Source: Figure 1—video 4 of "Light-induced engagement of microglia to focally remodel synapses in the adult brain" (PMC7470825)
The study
The authors use a laser to damage single synaptic sites in the retrosplenial cortex of living, anaesthetised adult mice (males, 3-4 months old at the start of imaging), and follow neurons and microglia through a cranial window by two-photon microscopy.

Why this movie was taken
It is an example from the Spine-PD experiments (title card "Spine-PD"; PD = photodamage), in which one dendritic spine is targeted with a line scan about 1 µm long (850 nm, 1 s). Green is EGFP in a subset of cortical pyramidal neurons (Thy1 promoter), here a dendrite; red is tdTomato in microglia (Cx3cr1-driven Cre, induced by tamoxifen); yellow marks overlap of the two, taken as apparent contact. An orange line marks the photodamage target. Microglia were not depleted. In this protocol one image is taken before photodamage (0'), then one every 10 min to 120'; the clock is printed in minutes. Single panel after the title card; scale not stated.

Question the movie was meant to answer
What happens, if anything, to the shape of spines on this dendrite and to the microglial signal near them in the two hours after photodamage, when and where?

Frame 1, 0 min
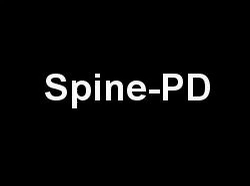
The system is a dendrite of a cortical pyramidal neuron in the retrosplenial cortex of a living adult mouse, together with the microglia that share its neuropil. Its spines are small actin-supported protrusions, most of which carry the postsynaptic side of an excitatory synapse; a narrow neck partly isolates each head, so damage or calcium entry could in principle stay local. EGFP fills the neuron and reports the shape of shaft and spines, but not whether a synapse works. tdTomato fills the microglia, whose fine processes, in other in vivo studies, survey the tissue continually over minutes and converge on injury, largely by sensing ATP through P2Y12 receptors.

The experiment injures one spine with a laser line about 1 µm long and asks whether so small a lesion draws in microglial processes, and whether the target or its neighbours then shrink, vanish, swell or grow. Overlap of the two labels will suggest contact, though optical resolution cannot prove membranes touch.

The state of the tissue is still unknown: this frame is only the "Spine-PD" title card, with no dendrite or microglia in view. The pre-damage image must supply the baseline for spine shape and for any microglial process already nearby.

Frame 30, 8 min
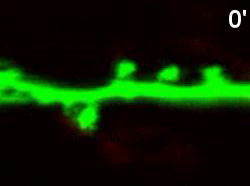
The dendrite is at rest before injury: the printed clock reads 0', so this is the baseline. Its shaft carries three spines along one side and one on the opposite side. Of the three, two have round heads whose necks are barely resolved, as expected when a neck is thinner than the optical limit and holds little EGFP, while the third joins the shaft through a broad base and looks stubby. The lone spine opposite has a large head, and fainter EGFP beside it reaches back to the shaft, perhaps a second small protrusion. Large heads generally go with large, strong synapses, though EGFP cannot show that here.

Microglial tdTomato is sparse: a faint trace borders the lone spine's outer edge and a dim patch lies farther out, with no clear overlap. This probably reflects thin or out-of-focus surveying processes, so weak signal near that spine later need not mean recruitment. No target line is drawn yet.

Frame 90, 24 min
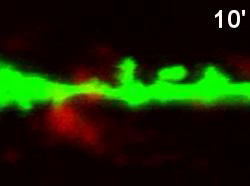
By the printed 10', microglia have converged on the injury and the targeted spine is gone. The laser line crossed the head of the lone spine, and no EGFP head remains there. tdTomato has risen about fourfold over the head's former place and more still just beside it, where the fainter protrusion stood, with a weaker patch across the shaft. This is recruitment, probably of processes drawn by ATP from the damaged site. The main mass meets a short, tapering EGFP stub, perhaps what is left of the fainter protrusion, and tdTomato also overlaps EGFP along the shaft, which suggests contact.

Bleaching alone is a poor explanation for the loss: EGFP diffusing from an attached shaft would refill a spine within seconds to minutes. The head probably collapsed or detached, but one 10-min step cannot show whether microglia helped remove it.

The injury also reached the shaft, which has thinned at the spine's base and thickened beside it, as in focal swelling after calcium entry and cytoskeletal disruption. The three opposite spines persist: the nearest now shows a clear neck, the middle head is elongated and the stubby one is broader, though a small focus shift could contribute.

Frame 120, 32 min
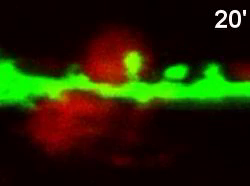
Microglia are still building up 20 min after damage, and contact now probably extends beyond the target to a spine that was never hit. On the target's side the tdTomato mass has spread along the shaft. Across the shaft, the weak signal seen at 10' has become a rounded mass about three spine heads wide, more like a bulbous process tip than a cell body. It abuts the nearest non-target spine, whose head now overlaps with tdTomato, though out-of-focus signal above or below could contribute.

That spine has a rounder head on a fainter, thinner neck, while the swelling at its base has eased, consistent with the shaft regaining ion and water balance. The middle head looks smaller and the stubby spine narrower, so focus may explain part of this. The target spine has not returned. A faint EGFP protrusion near the thinned shaft, on the side opposite the target, could be new growth or a shift in focus.

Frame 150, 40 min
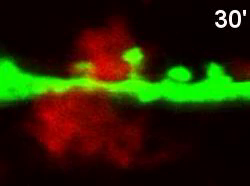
The nearest non-target spine is lengthening while microglia lie against it. Its tip now stands about 1.5 times as far from the shaft's axis as at 0', while the middle and stubby spines, which have no microglial overlap, have changed far less. Overlap has eased at its head since 20' and now lies mainly along its longer, thinner neck, so this spine is being reshaped rather than lost. In slice cultures, spines lengthen during microglial contact and a few stretch as a whole (PMC5964317); here pulling, actin-driven growth or a tilt into the plane could each contribute.

The dendrite also carries a more distinct protrusion beside the injured segment, on the side opposite the target. The faint EGFP bump seen at 20' has become a small, elongated head linked to the shaft by a thin bridge, both overlapping with tdTomato. This strengthens the case for a new filopodium or spine. Microglial contact triggers filopodia in the cortex of 8-10-day-old mice, but not at later ages tested (PMC5007295), so a pulled membrane or a refocused existing spine remains possible.

The rounded microglial mass has become lobed and brighter against the shaft, and on the target's side microglia have spread outward into lobes. The shaft between the masses remains thin, and the target spine is still absent.

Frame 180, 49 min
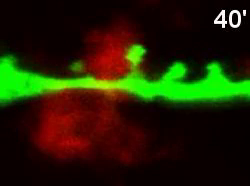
Microglia stay at the injury 40 min after damage, but their contacts are being rearranged more than expanded. On the target's side the tdTomato mass has dimmed beside much of the shaft and is concentrated farther out, in a curved outline around a darker centre. One faint strand, with some EGFP overlap, still meets the thinned shaft. It is probably a process holding on there, perhaps with a trace of neuronal membrane; no spine head has returned at the target.

Across the shaft, the small protrusion is now a fainter, rounder head whose bridge and microglial overlap are no longer seen. This weakens the case for stable new growth: it may be retracting, pinching off or leaving focus.

The nearest non-target spine keeps its neck, its head elongated, with microglia along the facing side. The middle spine now joins the shaft obliquely, perhaps only because of focus. The shaft bulge beside the constriction has smoothed, consistent with local recovery, but the constriction persists.

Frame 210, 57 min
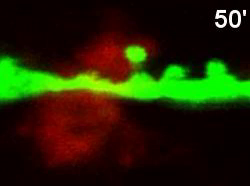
The injured shaft is regaining calibre 50 min after damage, while the target spine stays absent. The constricted segment is visibly thicker, probably as cytoskeleton and volume are restored, though a focus shift could add to it. The small detached-looking head has disappeared, and a low, broad bump now rises from the shaft nearby, overlapping with tdTomato. The head may have retracted, but the two do not line up exactly; it could also have pinched off or left focus. Its loss further weakens the case for stable new growth.

Microglia across the shaft have thinned out more than withdrawn: their signal is dimmer but covers about the same area, still borders the nearest non-target spine and now shows faintly beyond its head. That spine stays long, with a rounder head, a barely resolved neck and a raised base.

On the target's side, the strand to the shaft is no longer distinct. Near where it ended, a faint, rounded patch of EGFP now lies off the shaft within the microglial signal. It may be a fragment of the dendrite held by a process, though an out-of-focus neurite is possible. The tdTomato has closed into a fuller ring around a darker centre. The middle spine looks squatter and the stubby one rounder-headed, possibly only from focus.

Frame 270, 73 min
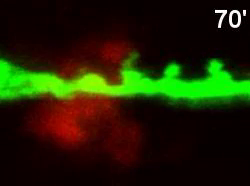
The nearest non-target spine, which the laser never hit, collapses or tilts out of view between 60' and 70'. At 60' it was still long, with a broad, bright head on a short visible neck that slightly overlapped tdTomato; at 70' only a dim, slanted stalk rises from a raised base, and no head is resolved. The middle and stubby spines stay sharp, so a general focus shift is unlikely. Delayed actin collapse with retraction toward the shaft is plausible. Microglial removal is possible, but their signal beside this spine has shrunk and no engulfed EGFP is seen there.

The shaft's recovery is not steady. At 60' a short stretch narrowed to a dim thread, just as microglial overlap along the injured shaft reached its strongest so far, and a faint EGFP speck stood beside it. By 70' the shaft had regained width, with a rounded bulge beside the former thread. The injured segment is evidently still unstable; whether microglia pressed on it or merely lay over it cannot be told.

On the target's side, the faint EGFP patch seen off the shaft at 50' is gone, the microglial ring has opened and concentrated into a brighter lobe, and the target spine remains absent.

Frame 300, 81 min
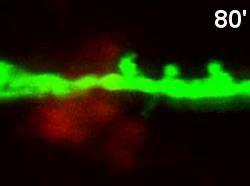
The nearest non-target spine's site carries a bright, thick protrusion with a small hooked tip at 80', where only a dim stalk was visible at 70'. It is shorter than the stretched spine of 60', and its distance from the middle spine, reduced at 60', is back to the 0' value. A gradual return toward the original position favours one spine that shrank and refilled through actin regrowth, or tilted out of plane and back, over a replacement, but 10-min steps cannot settle its identity. Microglia beside it have dimmed and show no clear overlap, so removal by them is not supported.

The dendrite also shows a faint, thin protrusion on the target's side, between the levels of the nearest and middle spines. It is away from the lost spine's site and resembles a filopodium, its tip pointing toward the outer microglial lobe without touching it. One dim image cannot exclude an existing process entering focus.

The injured shaft has exchanged its rounded bulge for two low swellings separated by a narrow waist, so its cytoskeleton and volume are probably still unsettled. Overlap with microglia persists there, although their mass on the target's side is somewhat dimmer and more broken up. The target spine remains absent.

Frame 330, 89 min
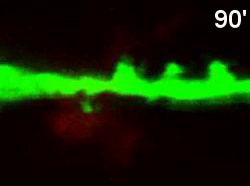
The injured dendrite has put out a small protrusion on the target's side between 80' and 90', just as the microglia pull back. A dim thin neck carries a small head from the injured segment, at or near the lost spine's base. This could be a new filopodium or early spine regrowth, since actin can extend one within minutes. A single image cannot exclude a surviving remnant coming into focus, and EGFP cannot show a synapse.

Microglial tdTomato has dimmed on both sides. Its remaining lobe lies just beyond the new head without clear overlap, and overlap along the shaft has nearly gone. Processes are probably withdrawing as damage signals fade, although a change in depth could dim them too.

The shaft's two swellings and waist have merged into a more even, still slim segment, consistent with cytoskeletal and volume recovery. The filopodium-like process has shrunk to a low bump, so it was transient or left focus. All three non-target spines persist, the nearest now broad-based.

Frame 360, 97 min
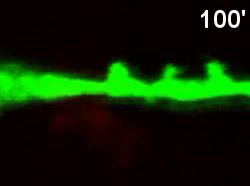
The protrusion at the injury site has not lasted: the dendrite held a thin neck and small head there at 90', and by 100' its edge is smooth with no EGFP stub. This weakens the case for spine regrowth. A filopodium whose actin disassembled could retract within these 10 min, but a remnant could also have left focus; the blurrier, mottled shaft beyond the injury suggests that the imaged depth shifted somewhat.

The injured shaft is now an even, slim taper, without the earlier swellings or waist, and its calibre is close to that before damage. It looks thin mainly because the segments on either side appear thicker than at 0', perhaps from lingering swelling or a change in focus.

Microglia continue to fade from the site. Overlap with the shaft is no longer clear, the lobe on the target's side has broken into dim patches, and almost no signal remains across the shaft. Continued process withdrawal fits, with depth perhaps contributing.

Three protrusions still stand opposite. The nearest has a compact, rounded head without visible microglial contact and now lies nearer the injury, about a fifth farther from the middle spine than at 0'. The middle and stubby spines look slimmer, possibly from focus.

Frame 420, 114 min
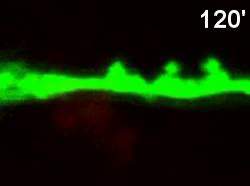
The dendrite ends the two hours with its target spine missing and three protrusions still standing on the opposite side. The injured shaft remains continuous and even at 120', with no new protrusion at the target. Its outline has held for about 20 min at close to its pre-damage calibre, while the flanking segments still look thicker than at 0', which suggests that the injured stretch has largely settled.

The nearest non-target spine kept its broad head through 110', then tapered to a narrower, pointed tip on a wide base by 120'. Ongoing actin turnover could reshape it this way, and so could a slight tilt. It has stayed about as far from the middle spine as at 100', so its shift toward the injury has stopped. The middle spine's head has become rounder above a short neck, and the formerly stubby spine now shows a distinct head, so these may be ordinary shape fluctuations or small focus changes.

Microglia have not left completely: dim tdTomato patches persist on the target's side, slightly regrouped, without clear overlap with the dendrite. Their signal has not fallen further since 100', so withdrawal has paused, and the strong recruitment was transient. The clear loss is confined to the target, but this movie cannot establish whether microglia caused it.

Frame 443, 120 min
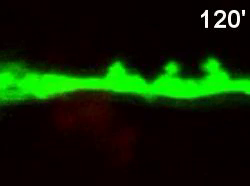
The dendrite and microglia show no new change, because the printed clock still reads 120' and the same final time point is being held. It therefore adds no evidence that the settled shaft, the three remaining protrusions or the dim tdTomato patches are stable beyond two hours.

The response this movie supports is local: the targeted spine was gone by 10' and had not returned by 120', while microglial recruitment beside it was strongest around 30' and had largely faded by 100'. The middle and stubby spines, without microglial overlap, changed shape only modestly. The nearest spine, with apparent contact, lengthened, collapsed to a stalk and was followed by a shorter protrusion at nearly the same place, probably the same spine, though replacement is not excluded. Contact thus went with remodelling rather than lasting loss at that site. Later regrowth of the target was not imaged, and a single dendrite with microglia present cannot separate direct laser damage from microglial removal.

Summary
Dendritic spines are actin-supported protrusions continuous with the shaft, and microglial processes patrol around them and are known to move toward injury signals such as ATP. At 0' the dendrite had three spines on one side and a lone, larger one opposite, with little microglial signal nearby. By 10', after a laser line crossed the lone spine, its head was gone and tdTomato was strong beside the site. The signal grew into masses on both sides of the shaft, peaking around 30', with apparent contact along it and on the nearest untargeted spine. That spine lengthened to about 1.5 times its starting reach by 30–40', dimmed to a stalk at 70', and was followed at 80' by a shorter, thick protrusion. The injured shaft thinned, partly recovered by 50', narrowed to a dim thread at 60' where microglial overlap was strongest, and by 100' was even and near its pre-damage calibre. Brief protrusions appeared at 20–40', 80' and 90', and none clearly persisted. Microglial signal fell sharply by 90' and held at faint patches from 100' to 120', probably after processes withdrew.

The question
The movie answers partly. The targeted spine disappeared between 0' and 10' and was absent at 120'; a small protrusion at its site at 90' was gone by 100'. Microglial tdTomato rose by 10', was strong on both sides from 20' to 60', and had faded by 90'. The middle and stubby spines, without microglial overlap, changed modestly; the nearest, with overlap, changed most. In the companion Spine-PD movie from a microglia-depleted brain, the targeted spine also faded by 10' and no red signal arose, so microglia are not required for such a loss, and the red signal here is unlikely to be laser-induced autofluorescence. Ten-minute sampling, possible focus changes and single dendrites leave the cause of the other changes unresolved.

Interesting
1. The nearest spine lengthened while tdTomato overlapped it and shortened as the overlap faded. From 60' to 100' its position shifted steadily toward the injury, passing its 0' spacing from the middle spine by about a fifth. Slice-culture spines also lengthen on microglial contact (PMC5964317). The gradual shift favours one spine that stretched, collapsed and regrew, but replacement at 70–80' is possible. Confidence is high for the changes, low for the cause. Minute-interval z-stacks with a PSD-95 label, with and without microglia, would test identity and cause.

2. Short-lived protrusions arose on or near the injured segment. They could be filopodia from a destabilised actin cortex, perhaps encouraged by microglia, although contact-induced filopodia in another cortical area were confined to the second postnatal week (PMC5007295). Confidence is low to moderate because focus could mimic them. Z-stacks with an actin reporter, with and without microglia, and on undamaged dendrites, would help.

3. Microglial signal formed a ring around a darker centre at 40–50', and a faint EGFP patch lay within it, off the shaft, at 50'. It could be processes walling off the lesion, or holding a piece of dendrite. Confidence is moderate for the shapes, low for function. Volumetric imaging with a lysosomal or membrane marker, and P2Y12 block, would distinguish these.

